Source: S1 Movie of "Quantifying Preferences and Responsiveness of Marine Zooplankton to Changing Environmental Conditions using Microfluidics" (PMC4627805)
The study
The authors build microfluidic chambers in which small swimming marine animals move freely between parallel streams of different water chemistry, and track their positions, speed and turning.

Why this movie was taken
It shows the laminar flow device in use with larvae of the marine annelid Platynereis dumerilii, 5 days post fertilization. Transmitted-light view of one square chamber (4 x 4 mm in the methods) holding several larvae; there is no fluorescent marker. Ten sea water streams adjusted with HCl or NaOH flow from right to left. From top to bottom their pH is 3, 4, 5, 6, 7, 7.5, 8, 9, 10 and 11. The two outermost streams (pH 3 and pH 11) carry a dye, which makes it visible when laminar flow is established. Playback is 10 frames per second; the real interval between frames is not stated for this movie, and no clock or scale bar is printed.

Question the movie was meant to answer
Where in the chamber are the larvae, and how do they move, before and after the pH streams are established?

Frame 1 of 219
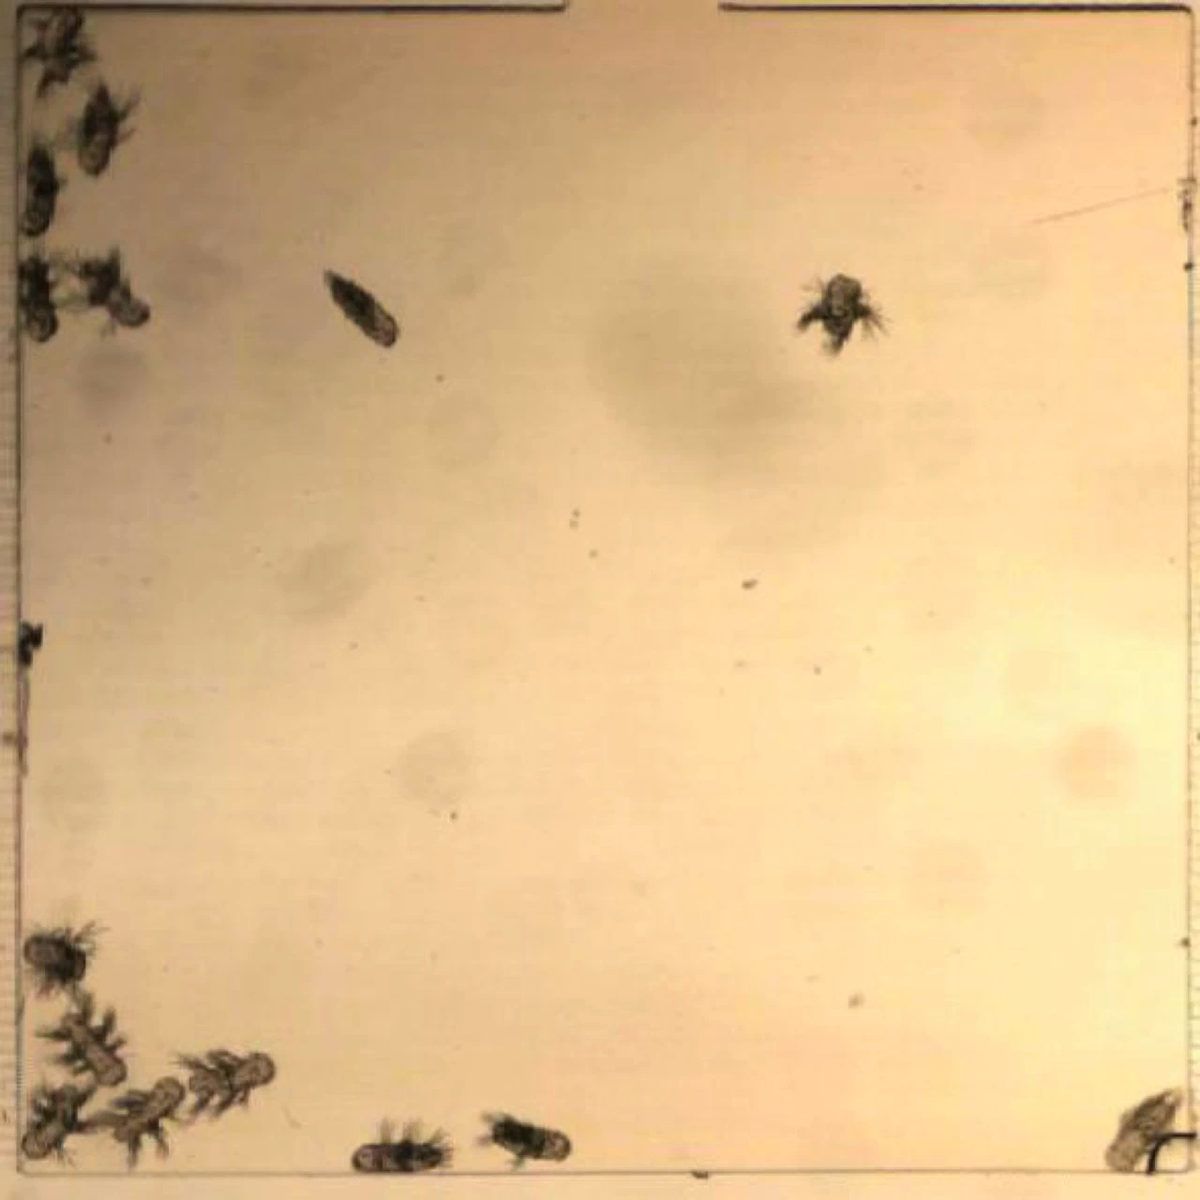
These are three-segmented nectochaete larvae of *Platynereis*, each with a rounded head, a muscular trunk and paired parapodia bearing fans of chaetae. From other work, ciliary bands drive their swimming, while trunk muscles bend the body for turning and crawling. Sensory cells in the head, including the nuchal organs and the antennae and palps, can guide both. The experiment will lay ten pH streams side by side, so a larva can sample its surroundings simply by swimming across them. It asks whether larvae leave damaging acid or alkali and settle near the pH of sea water, about 8.

For now the choice has probably not begun: neither outer stream shows its dye band, so ordered laminar flow is not visible. About 15 larvae are present, mostly against walls, with two groups of about five in the downstream corners, two along the lower wall and one in the lower upstream corner. This could reflect wall-following, a light response or earlier flow during loading, so it should not be read as pH preference. Two larvae are in open water. One is slender with its chaetae folded back, consistent with cruising; the other has them splayed, perhaps in a startle-like posture or because it is viewed nearly end-on. One frame cannot show who is moving.

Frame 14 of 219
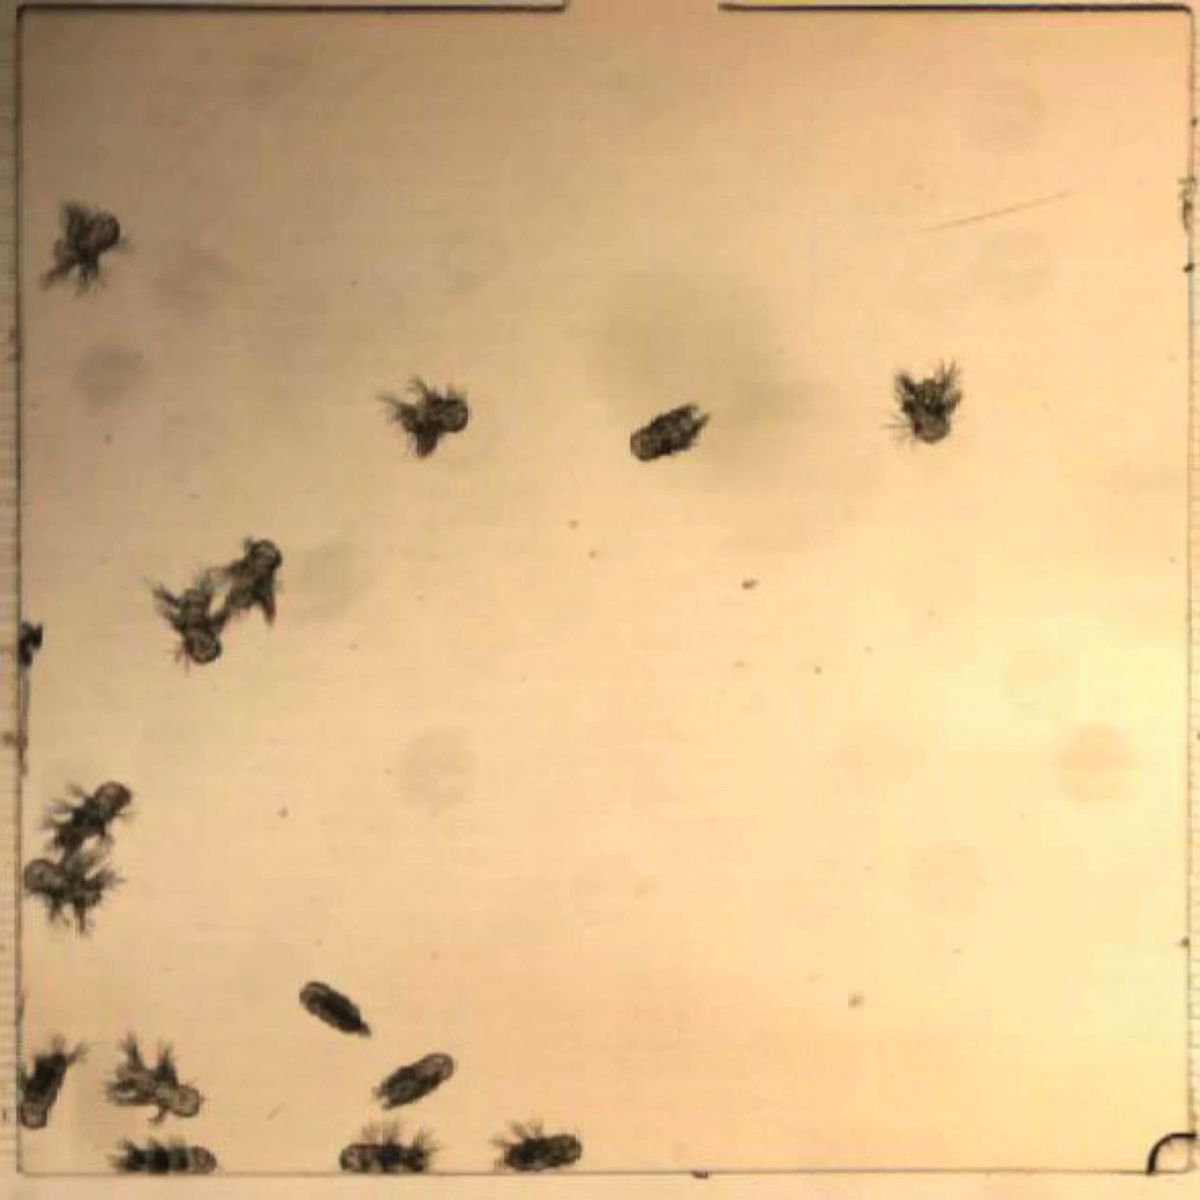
The larvae are actively exploring, and this happens before any visible pH choice: neither outer stream shows dye. The group in the upper downstream corner has broken up, leaving one larva near that wall, while others have moved into open water. The larva in the lower upstream corner left early. Wall contact is therefore temporary for many animals, although the two on the lower wall have barely shifted and are probably resting there.

Slender larvae with folded chaetae turn up in widely separated places, consistent with fast ciliary cruising. The splayed larva in open water initially stays nearly in place while its heading changes, so an end-on view is a less likely explanation. In other work, *Platynereis* larvae arrest their cilia and raise their parapodia when startled; here the posture more likely accompanies slowing or turning, since many larvae hold it.

Late on, a fine thread drifts downstream. That could be the first flow, or the wake of a larva that had just passed close by.

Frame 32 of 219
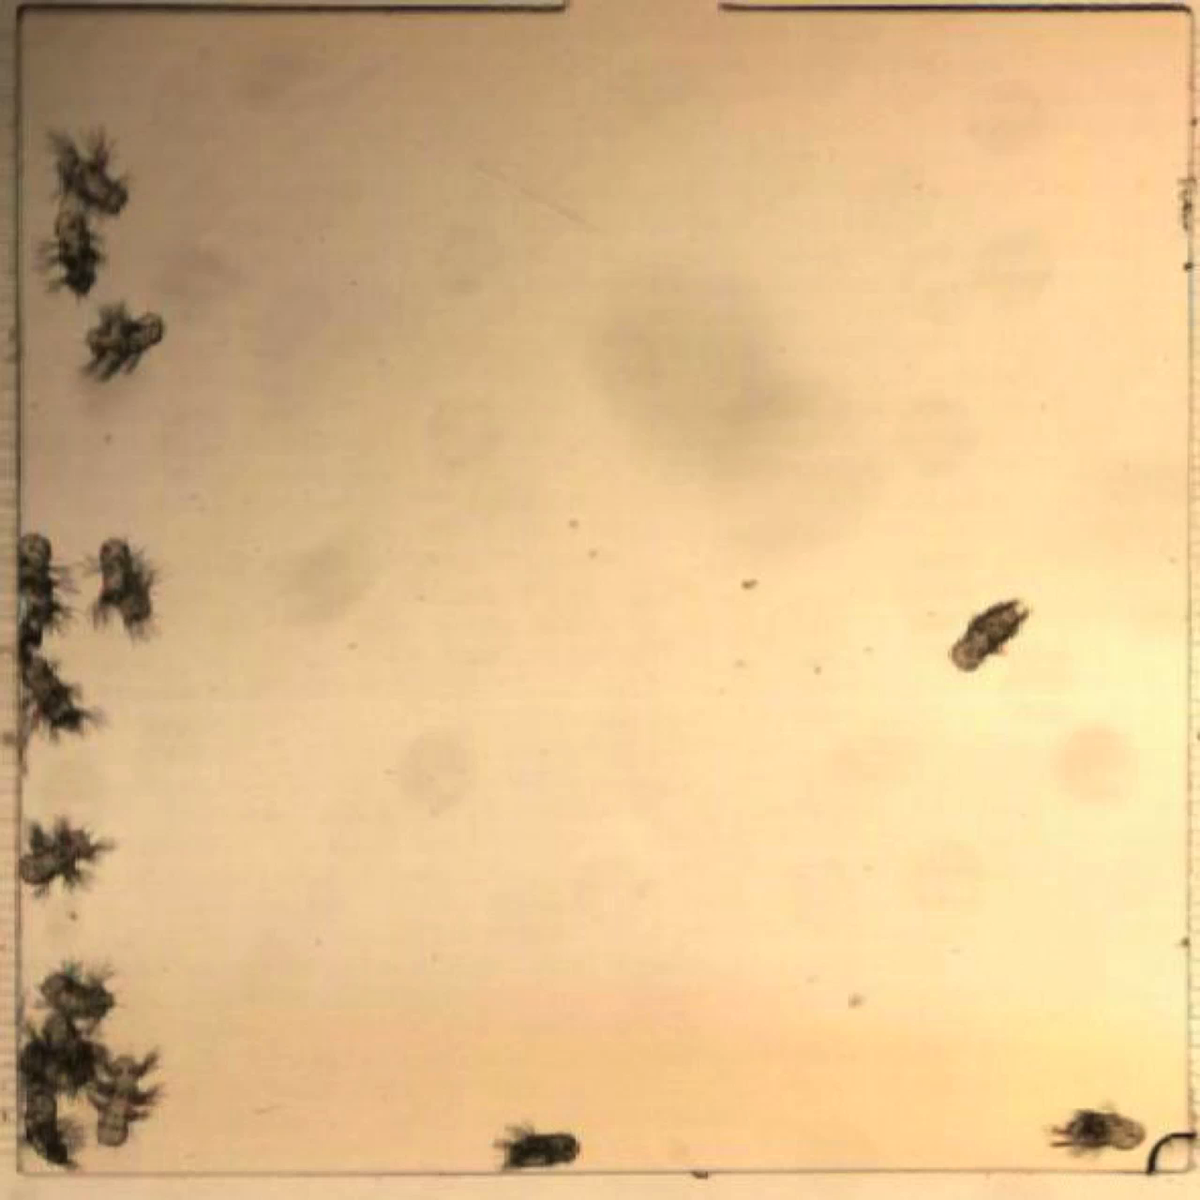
The larvae are now collecting along the downstream wall, probably because weak flow is carrying them there while many are not cruising. About a dozen are on or near it, spread from top to bottom. The nominal pH 11 stream is starting to arrive: its dye now tints a band along the lower margin, while the acid side is still undyed. Yet five or six larvae remain in that lower margin, as many as before, so no avoidance shows.

Several splayed larvae travel downstream through open water with their heads facing upstream. Tail-first travel suggests drift, since cilia normally propel a larva head-first.

The passive thread also tumbles downstream across over a third of the chamber, which favours flow over a passing wake. It stalls at the end while nearby larvae still reach the wall, so flow may be uneven and some larvae may contribute their own movement.

Swimming can evidently overcome this drift: one slender larva with folded chaetae runs upstream along the lower wall to the corner, and another remains in upstream open water. Of the two lower-wall larvae thought to be resting, only one stays put.

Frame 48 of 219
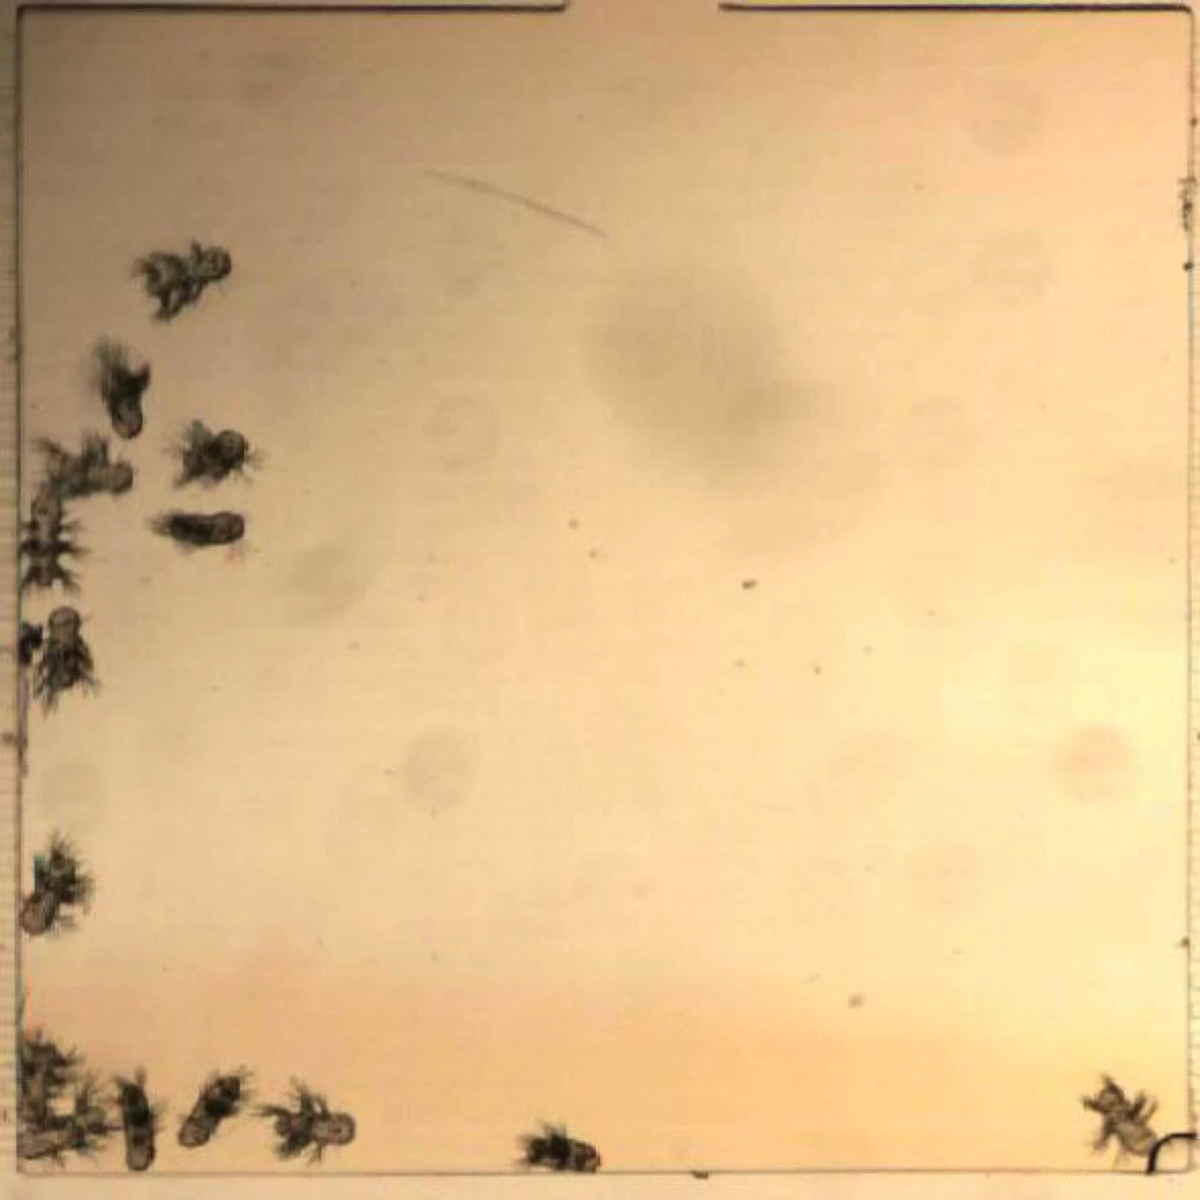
The larvae along the downstream wall are redistributing, and the upper group is shifting toward mid-height. Four collect near the upper part of the wall, apparently joined by the larva from upstream open water, then string out lower down and merge with the middle group, leaving the upper downstream corner empty. Swimming or a sideways current could explain this. Acid is an unlikely cause, since no dye has entered the upper margin.

The alkaline side differs: its dye has strengthened by about half since frame 32 and now forms a distinct lower band with a soft inner edge. About six larvae are still in that band, so its arrival has not driven them out.

Several larvae face upstream, and some leave the wall head-first with chaetae still splayed, so spreading them does not always mean stopping. The formerly slender larva also splays before crossing downstream. The nearby thread barely moves, suggesting weak flow or snagging; my drift explanation is therefore less secure for this interval. The lower-wall larva advances only slightly, while the one in the upstream corner keeps turning and changing posture.

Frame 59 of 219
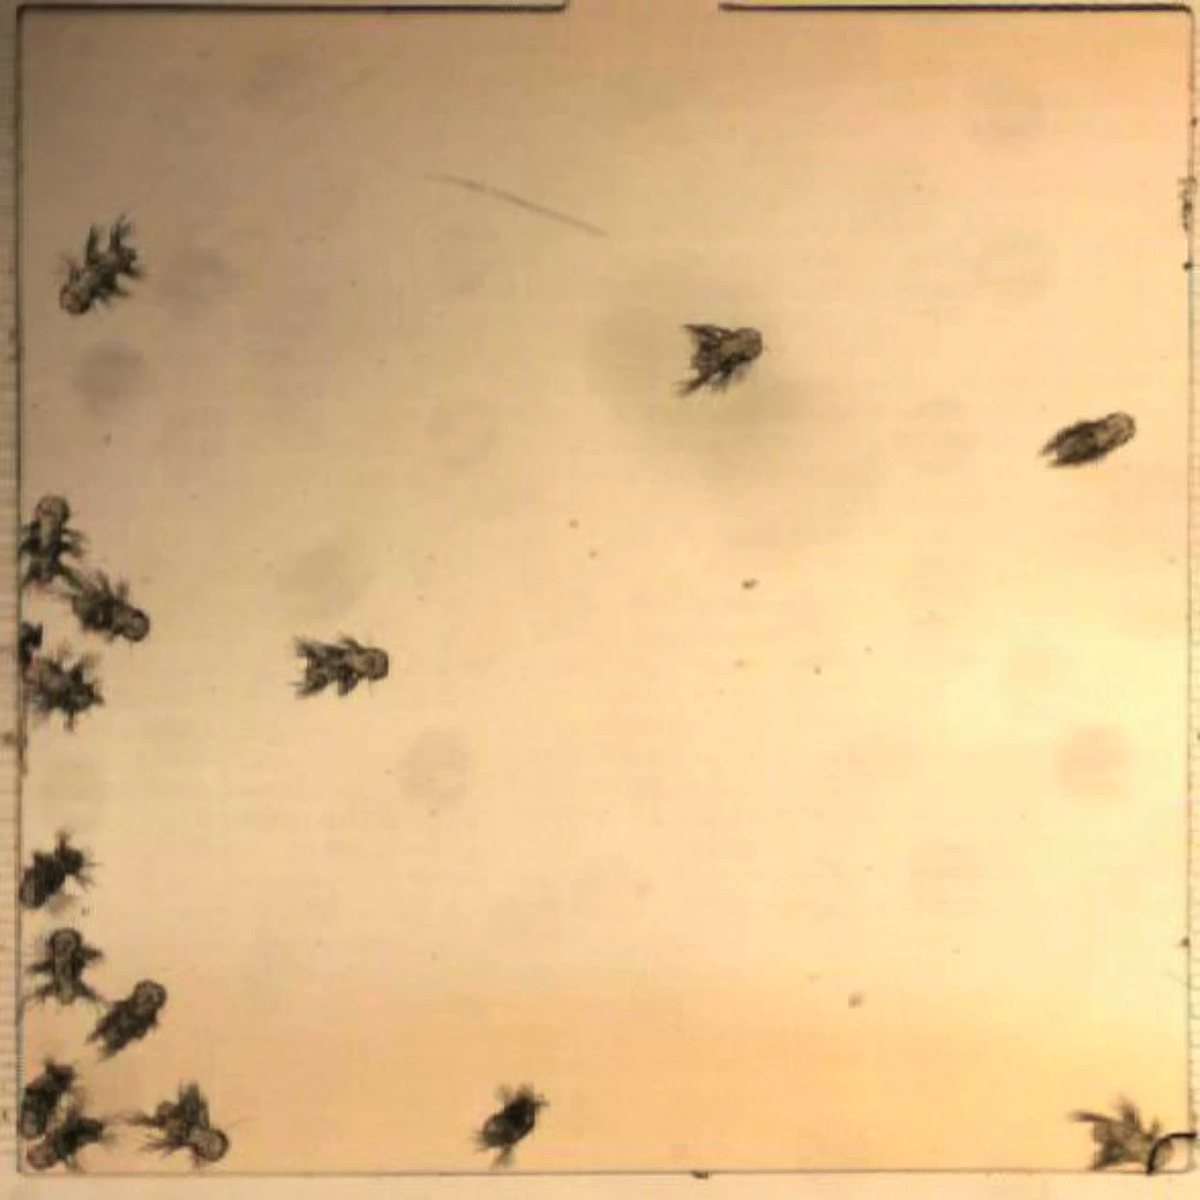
The larvae are dispersing again, and ciliary swimming is strong enough to carry some of them far from the downstream wall. Three leave the upper group and head upstream. The leader folds its chaetae and covers about half the chamber in a short burst, then slows sharply but keeps advancing. A splayed larva also gains ground head-first, so spread parapodia need not mean arrested cilia. A third larva, now splayed at mid-height, slides tail-first downstream while still facing upstream, probably drifting on weak flow while its cilia are stopped or outmatched.

The thread holds the same position throughout, so it is probably snagged and its stillness should not count against drift.

The lower downstream cluster loosens as some animals move up the wall. The long-stationary lower-wall larva finally lifts away, while the one in the upstream corner leaves and returns. The alkaline dye band is well established, yet five or six larvae still occupy it, so they do not flee its arrival. Acid dye is only beginning to show at the upstream end of the upper margin. One larva lingers in the upper downstream region, where no acid dye has arrived.

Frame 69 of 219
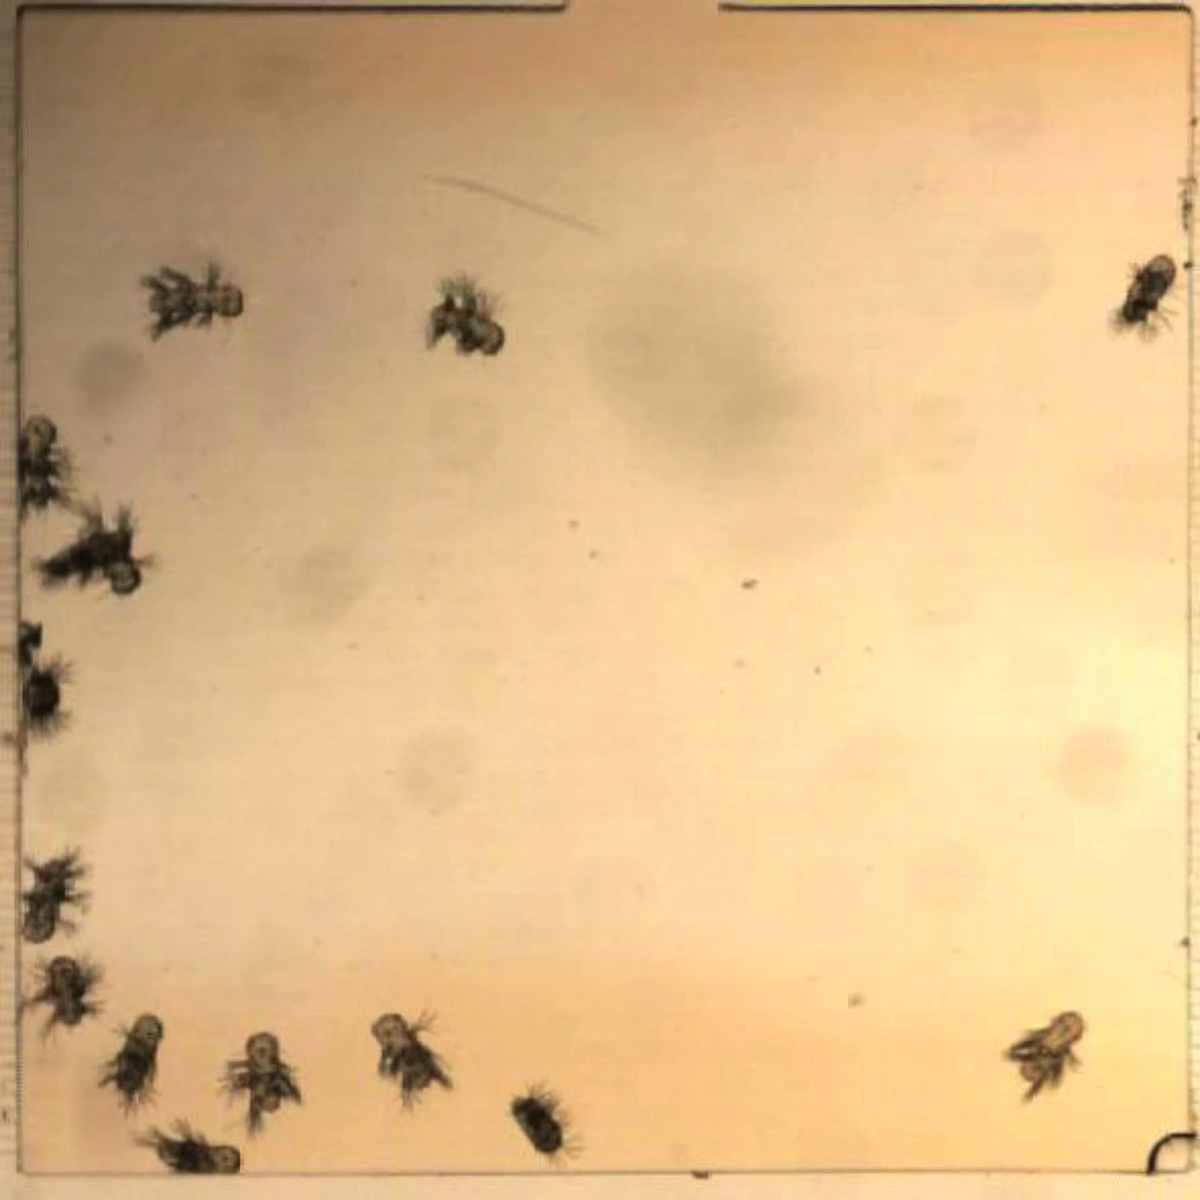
The larvae alternate between powered swimming and drifting, and one animal now shows both. The upper open-water larva folds its chaetae, gains ground upstream, then splays and slides back tail-first across more than a third of the chamber with its head mostly upstream. Its cilia have probably stopped or weakened, leaving it to the flow. The neighbour nearer the downstream wall edges upstream over the same interval despite being splayed, so posture alone still does not reveal ciliary state. The former leader turns, loops through open water, then folds again and reaches the upstream wall.

The acid stream arrives now: dye sweeps along the upper margin from the upstream end and reaches the downstream side within about ten frames. No larva is there to meet it. The alkaline band is already strong, and about six larvae are still inside it.

Along the lower wall, the upstream-corner larva leaves, and a slender larva later runs upstream before splaying and lifting away. The lower downstream cluster also breaks up: three larvae end near the wall, still in the tint, with heads pointing inward. That could be the start of alkali avoidance or ordinary exploration.

